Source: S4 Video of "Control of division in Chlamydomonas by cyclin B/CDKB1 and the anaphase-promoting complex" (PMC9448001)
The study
The authors use long-term single-cell time-lapse microscopy of the unicellular green alga Chlamydomonas reinhardtii, in wild type and temperature-sensitive mutants, to test what cyclin B, its kinase partner and the anaphase-promoting complex do in division. This alga divides by multiple fission: a large mother cell goes through rapid successive divisions inside its own wall.

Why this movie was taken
It is the wild-type reference for the mutants. The cell expresses EB1-mNeonGreen, which marks the plus ends of growing microtubules. Left: brightfield. Right: EB1-mNeonGreen in yellow, chloroplast autofluorescence in blue. Single focal plane near the cell's midline, one frame every 3 min, low light to keep cells alive, on agarose at about 33 °C. The printed clock (hours:minutes:seconds since the time-lapse began) is blurred but appears to run from 07:30 to 10:57. Axis numbers are plot coordinates; the length of the white bar at lower left is not stated.

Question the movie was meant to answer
Where is EB1 in a wild-type cell during multiple fission, how does its pattern change over time, and how do those changes relate to what is seen in brightfield?

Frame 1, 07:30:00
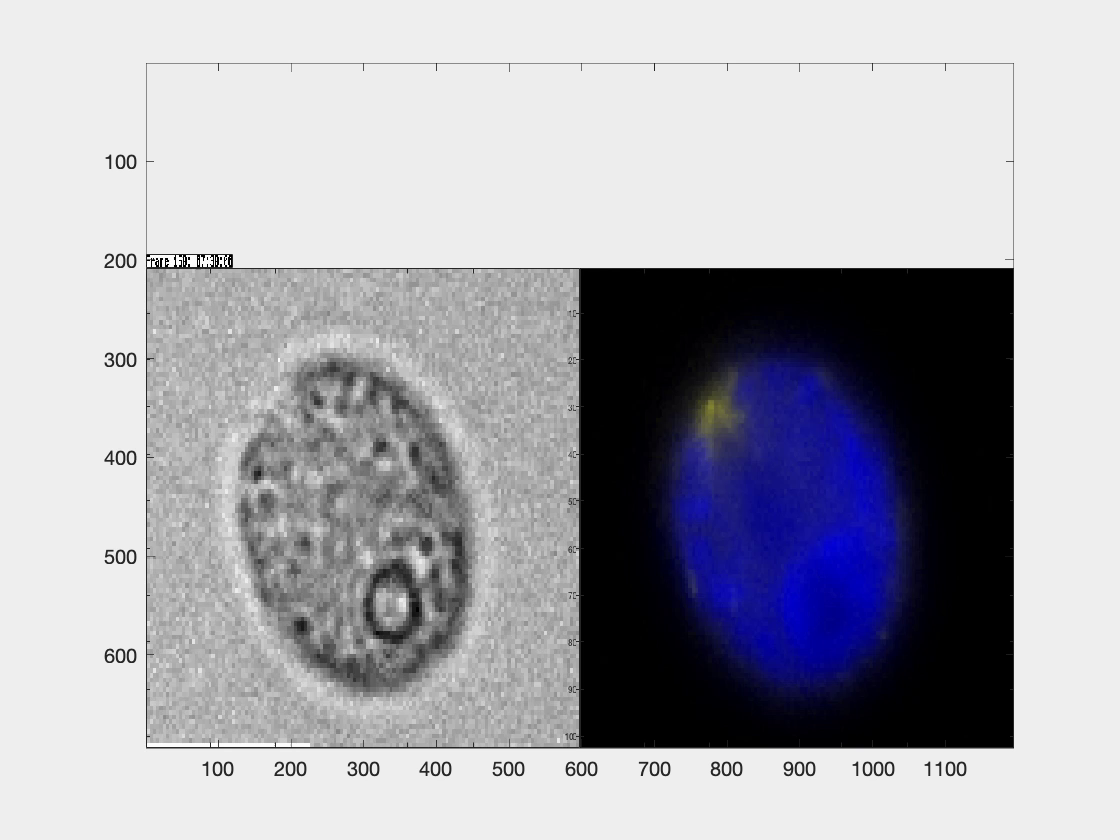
This is a single *Chlamydomonas* mother cell that has grown large in G1 and appears not yet to have begun division. A cup-shaped chloroplast fills most of the cell, and the starch-sheathed pyrenoid, where carbon is fixed, stands out as a ring in brightfield at the basal end. The dimmer autofluorescence in mid-cell probably marks the nucleus and cytoplasm held within the cup, although neither is labelled; EB1 is also lower there than in the surrounding cytoplasm, as expected if it is largely kept out of the nucleus.

In interphase cells studied elsewhere, basal bodies at the anterior pole anchor the flagella and organise microtubules that run back beneath the cortex, with EB1 riding on their growing plus ends. The same pattern fits here: EB1-mNeonGreen is concentrated in one patch at the pole opposite the pyrenoid, with short faint extensions and a few weak cortical spots that may be growing ends. The patch lies inside a shallow gap in the granular chloroplast, so this indentation is probably the chloroplast's anterior opening, filled with basal-body cytoplasm, rather than a furrow. No cleavage plane crosses the cell.

No spindle-like EB1 structure is visible, so the array still looks like interphase. In multiple fission this array must be rebuilt into a spindle and then into cleavage-associated microtubules, repeatedly. The movie tests when EB1 leaves its polar site, where it goes, and how each move relates to cleavage, as a reference for the cyclin B, CDK and APC mutants.

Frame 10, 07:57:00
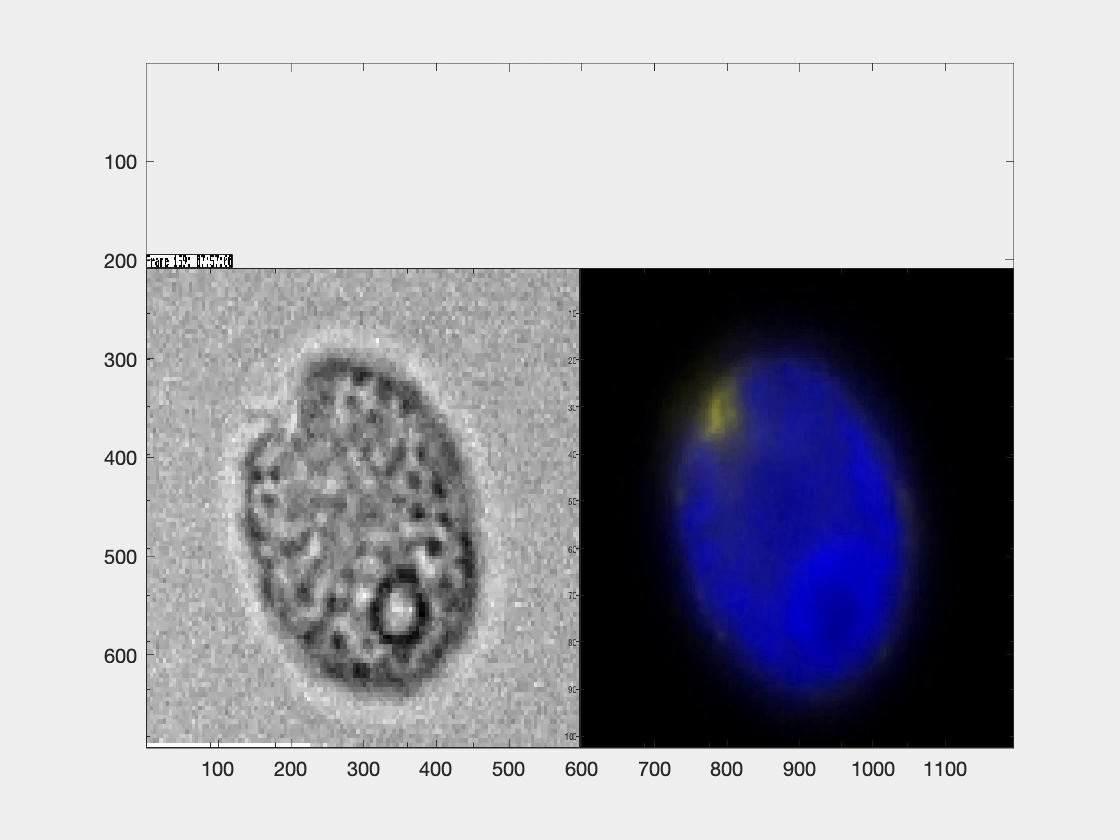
The cell remains in an interphase-like state, and nothing in these 27 minutes shows it preparing to divide. EB1 stays at the anterior pole at nearly the same strength, so microtubule growth is probably still focused near the basal bodies. Its short extensions and cortical spots come and go, as expected if plus ends grow and shrink faster than the 3 min sampling.

In brightfield the anterior notch looks sharper in the last few minutes. The EB1 patch sits inside it, however, and the gap in chloroplast autofluorescence there keeps the same area and depth, so the notch is best read as granule-free cytoplasm in the chloroplast's opening, seen with better contrast, and not as membrane drawing inward. No cleavage plane crosses the cell and the single pyrenoid is intact.

EB1 remains lower over the presumed nucleus than in the surrounding cytoplasm, which fits a closed interphase nucleus. With no spindle-like EB1 in this plane, mitosis has not visibly begun.

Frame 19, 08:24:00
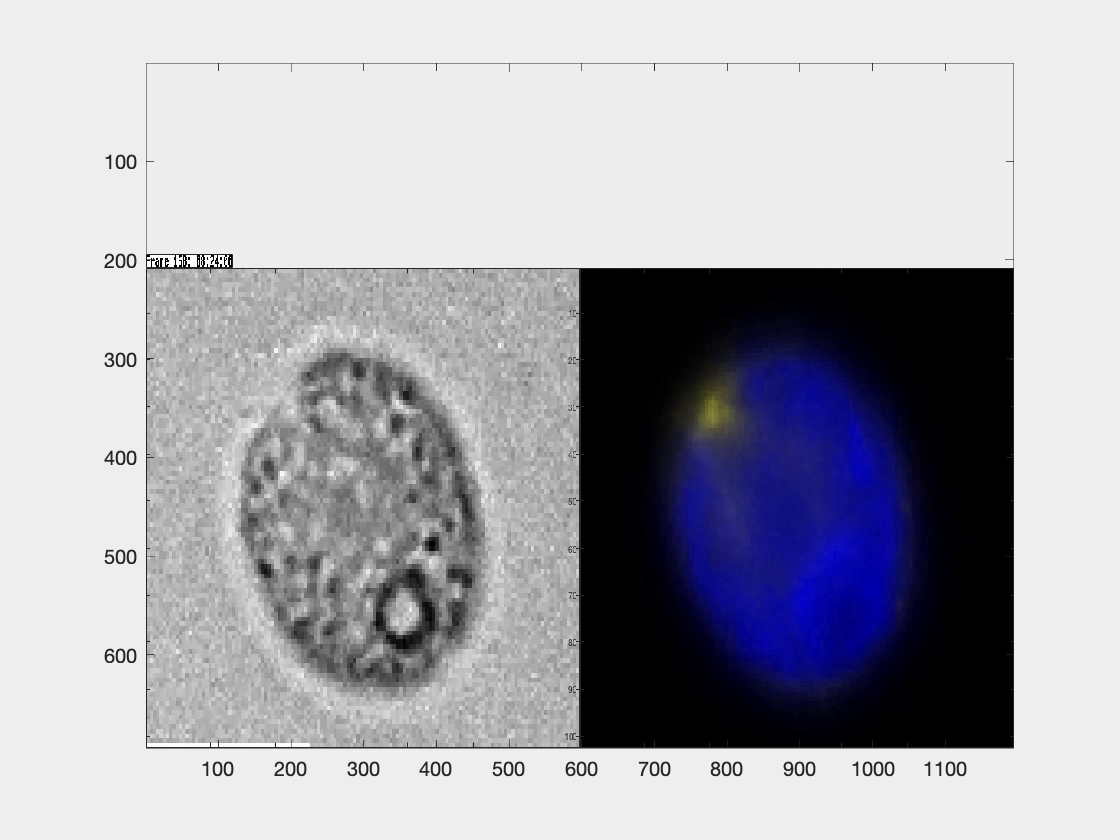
The cell has not cleaved, but its anterior end is beginning to open. The gap in the chloroplast around the EB1 patch has grown by roughly half since 07:57, and in brightfield pale, granule-poor cytoplasm now occupies it, so the sharp notch looks shallower. This is most simply the chloroplast drawing back from the basal-body region, and no furrow extends from it.

The mid-cell has also become smoother in brightfield, with granules now mostly around its edge. Part of that is probably refocusing: EB1 dims over the whole cell until 08:15 and recovers at 08:18, as the brightfield texture changes. The dimming of the polar patch in those minutes is therefore not good evidence of less microtubule growth.

EB1 remains at the anterior pole, with short prongs, a brief cortical streak, and by 08:24 faint streaks reaching into the cell. EB1 over the presumed nucleus, earlier lower than in the basal cytoplasm, now about equals it. Microtubules growing around the nucleus would explain both, but the streaks are too weak to call a spindle. The pyrenoid is still single.

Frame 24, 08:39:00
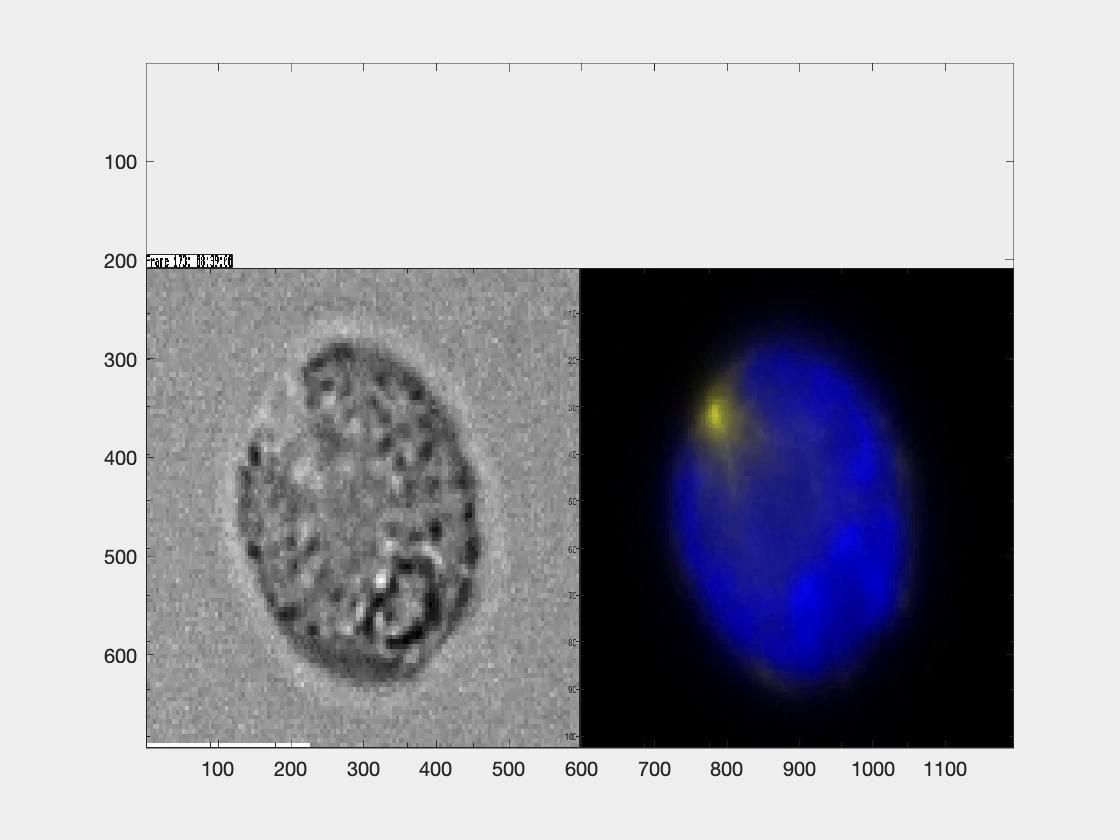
The cell still shows no spindle, but microtubule growth from the anterior pole appears to be increasing. The EB1 patch brightened within the first 6 min and is now tighter. Streaks reach from it deep into the cell, and at 08:33 they run along both sides of the dim central region that I take to be the nucleus. EB1 signal over that region has risen too, and by 08:39 is about 40% above the basal cytoplasm that it only equalled at 08:24. Microtubules growing from near the basal bodies around the nucleus would explain this, perhaps as a step toward mitosis, although EB1 entering the nucleus or a shift in focus could contribute. EB1 spots at the basal cortex are brief and probably mark plus ends arriving at the far end.

The pyrenoid remains single, but its starch-sheathed ring has become elongated and uneven, and the neighbouring cell edge has flattened. This could be early remodelling before the chloroplast divides, or a tilt of the pyrenoid. Clear cytoplasm occupies a chloroplast opening that is still widening, and no furrow extends from it.

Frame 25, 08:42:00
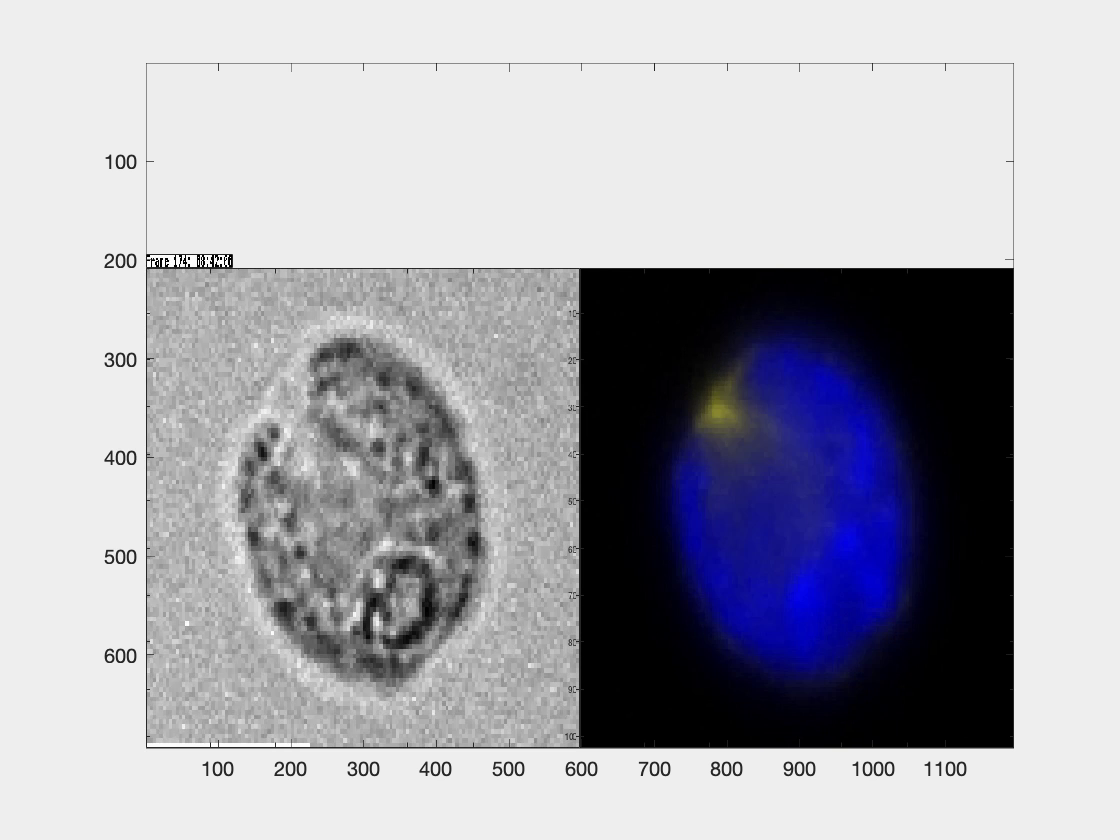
The anterior EB1 focus has opened out within one 3 min step, so microtubule growth near the basal bodies is probably being redistributed, perhaps as the cell approaches mitosis. The tight spot has become a dimmer, roughly three-armed patch: two arms follow the anterior surface to either side, and a broader haze enters the cell toward the presumed nucleus. The basal bodies moving apart, or more plus ends growing along the surface, could produce this shape. However, this patch has spread and tightened before, so one frame cannot establish a lasting change. There are still no two facing poles or a spindle in mid-cell.

Clear cytoplasm at the anterior opening now seems more continuous with the smooth mid-cell, between better-defined granular shoulders. The chloroplast is probably parting further there, since the gap in its autofluorescence is also slightly larger, although sharper brightfield contrast suggests that focus changed as well. The pyrenoid ring is single and still elongated, without the smooth closed outline it had before about 08:30, so early remodelling remains as likely as tilt or focus. No furrow crosses the cell.

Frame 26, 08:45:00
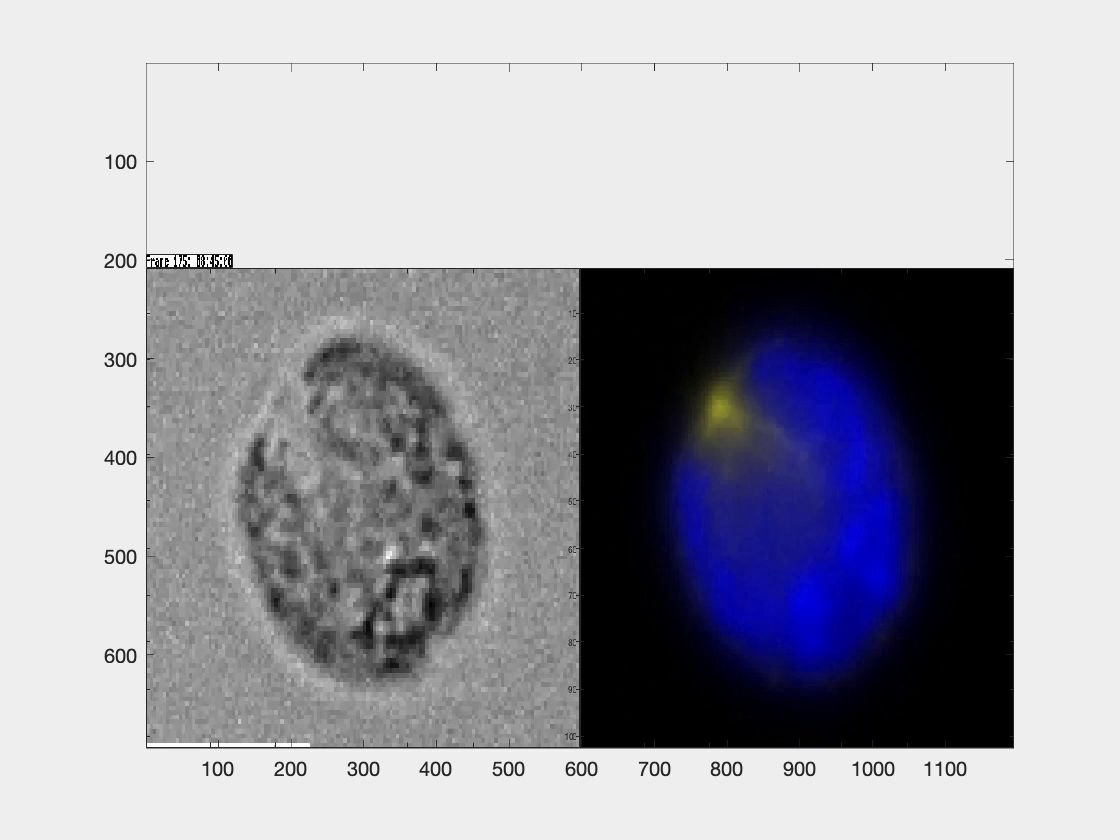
The anterior microtubule array is still organised from one pole, but its growth now seems directed more into the cell than along the surface. The EB1 arms that followed the anterior membrane have drawn back into a rounded focus within 3 min. From it a broad haze fans toward the presumed nucleus, and a faint streak follows the nuclear region's anterior side, on the flank away from the notch. The three-armed shape was therefore probably a brief fluctuation, not lasting basal-body separation. EB1 over the nuclear region is now about twice that in the basal cytoplasm. Plus ends growing over the nuclear surface would explain this, and such growth could prepare for spindle assembly. There is still no second pole or mid-cell spindle, so mitotic entry is not shown.

The chloroplast is opening faster at the anterior end: the gap in its autofluorescence grows by about a third in this single step, and clear cytoplasm fills it without a furrow. The pyrenoid remains single. Its starch-sheathed ring is still uneven, as it has been since about 08:30, and the nearby cell edge is slightly indented. A change that lasts this long points to remodelling more than to a passing tilt or focus shift, although one plane cannot exclude those.

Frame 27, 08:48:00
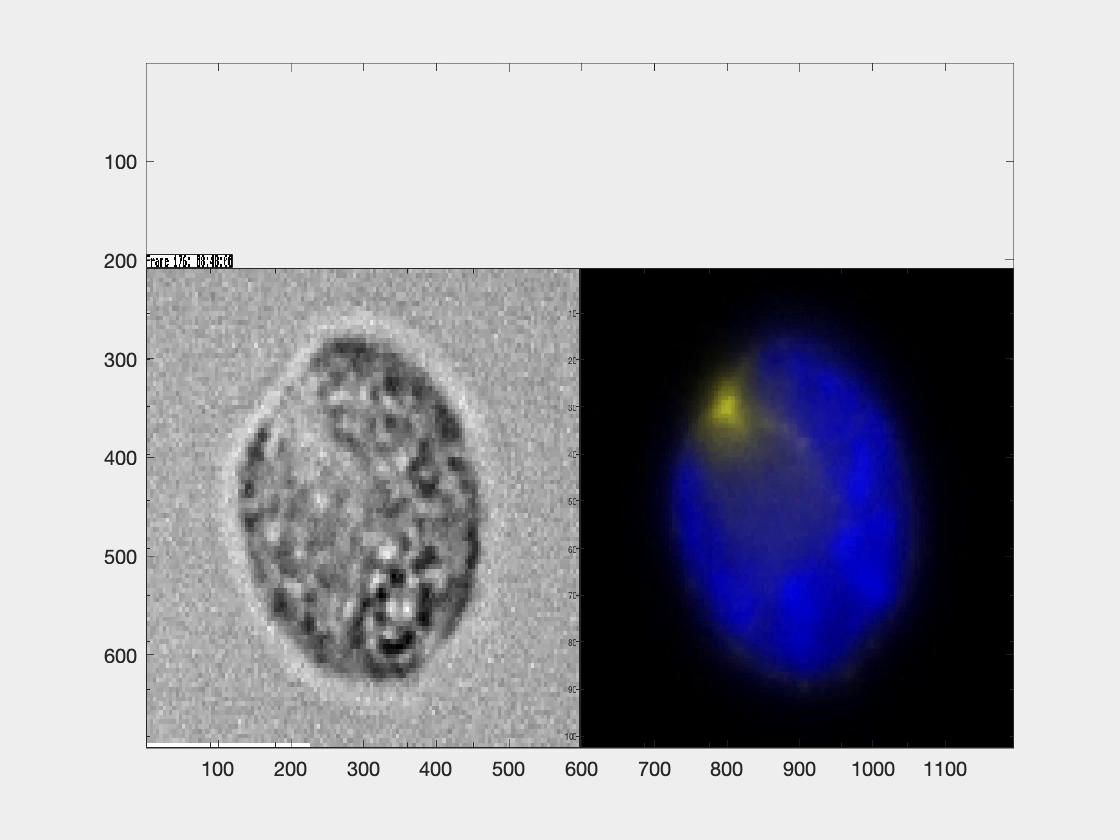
The cell is still in its one-pole, pre-spindle state, but EB1 is gathering over the nuclear region as the chloroplast opens toward it. The haze over the dim central region has strengthened to about three times the level in the basal cytoplasm, the reverse of the early frames, when EB1 was lower there. Microtubules growing over the nucleus would explain it, as would unbound EB1 entering the nucleus before mitosis; without a nuclear marker these cannot be separated. The polar focus has also brightened within 3 min, with a short arm along the anterior surface. The faint streak on the far side of the presumed nucleus persists from the previous frame and now seems to follow its edge further. A track lasting two frames fits a bundle repeatedly used by growing plus ends better than a single passing tip, and supports microtubules wrapping the nucleus.

The gap in the chloroplast has grown by another quarter or so, and clear cytoplasm fills it up to a nearly straight anterior edge, so the cell surface there is not furrowed. The pyrenoid's starch ring looks broken. Brightfield texture also changed across the cell, so focus may contribute, but the ring has lacked its smooth closed outline for about 15 min and progressive remodelling is at least as likely.

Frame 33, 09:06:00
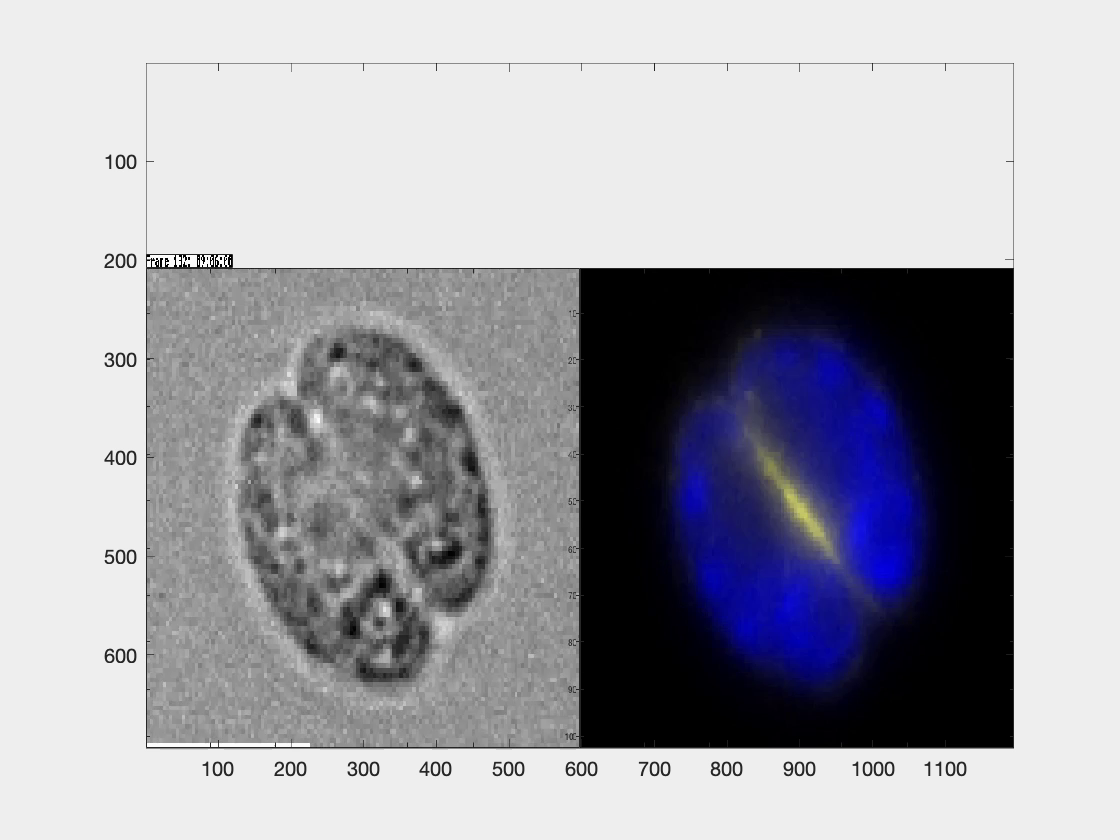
The cell has gone through its first mitosis and is now cleaving, in under 15 min. EB1 stayed as a single anterior focus until 08:54, then by 08:57 resolved into two bright spots joined by an arc along the anterior surface, probably the spindle poles. At 09:00 a broad, intense EB1 mass filled the clear anterior cytoplasm, consistent with dense plus-end growth in a spindle. I had looked for a spindle in mid-cell, but it formed at the anterior pole.

By 09:03 EB1 had moved to a curved band through the cell, roughly perpendicular to the pole-to-pole line, and by 09:06 to a straight line between the daughters. Furrows cut in at the earlier notch site and from the basal flank, and chloroplast signal parts along this plane. Growing microtubules thus mark the plane, probably guiding membrane to it. A second pyrenoid-like body appears across the furrow, suggesting pyrenoid division or new assembly.

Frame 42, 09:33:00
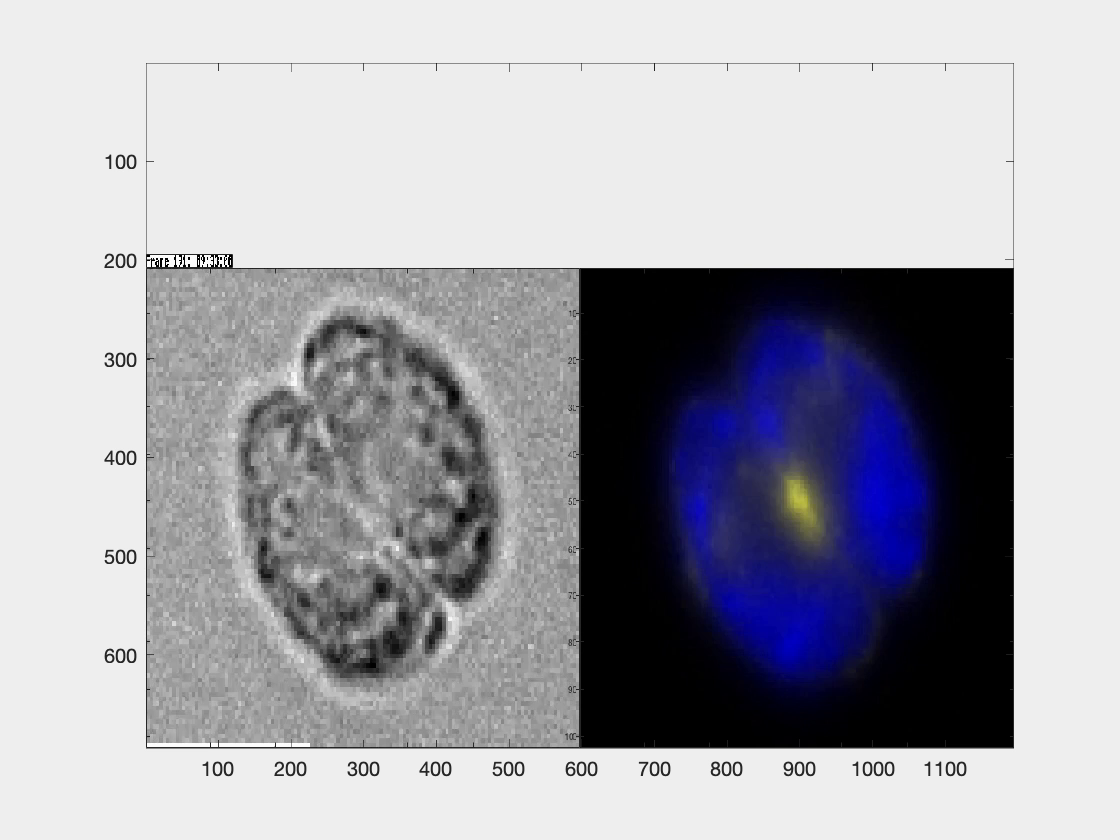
The first cleavage is finishing while EB1 shifts from marking the furrow to a compact focus, so the daughters are probably rebuilding polar microtubule arrays. The EB1 line dimmed by about a third between 09:06 and 09:09, then its outer stretches withdrew while its middle brightened: by 09:21 less than half of the line's length remained, and by 09:24 the focus midway along it was as bright as the line had been. It has stayed bright and slightly elongated since. Growth spread along the furrow was therefore strongest early, while the brightfield boundary became an almost continuous pale line only by 09:33; complete separation cannot be confirmed in one plane.

In other work, basal bodies of *Chlamydomonas* daughters end up near the mother's centre beside the furrow. This focus may be two such sites close together, though leftover cleavage microtubules are possible. Dim areas flanking it are probably the daughter nuclei. No second spindle is visible.

One daughter showed a clear pyrenoid ring until about 09:15, which then faded; the other's pyrenoid-like body became streaky by about 09:12. In other work the pyrenoid's Rubisco matrix dissolves around each chloroplast division and re-forms from small condensates (PMC13086578), so breakdown of both bodies would fit, but focus could also hide them.

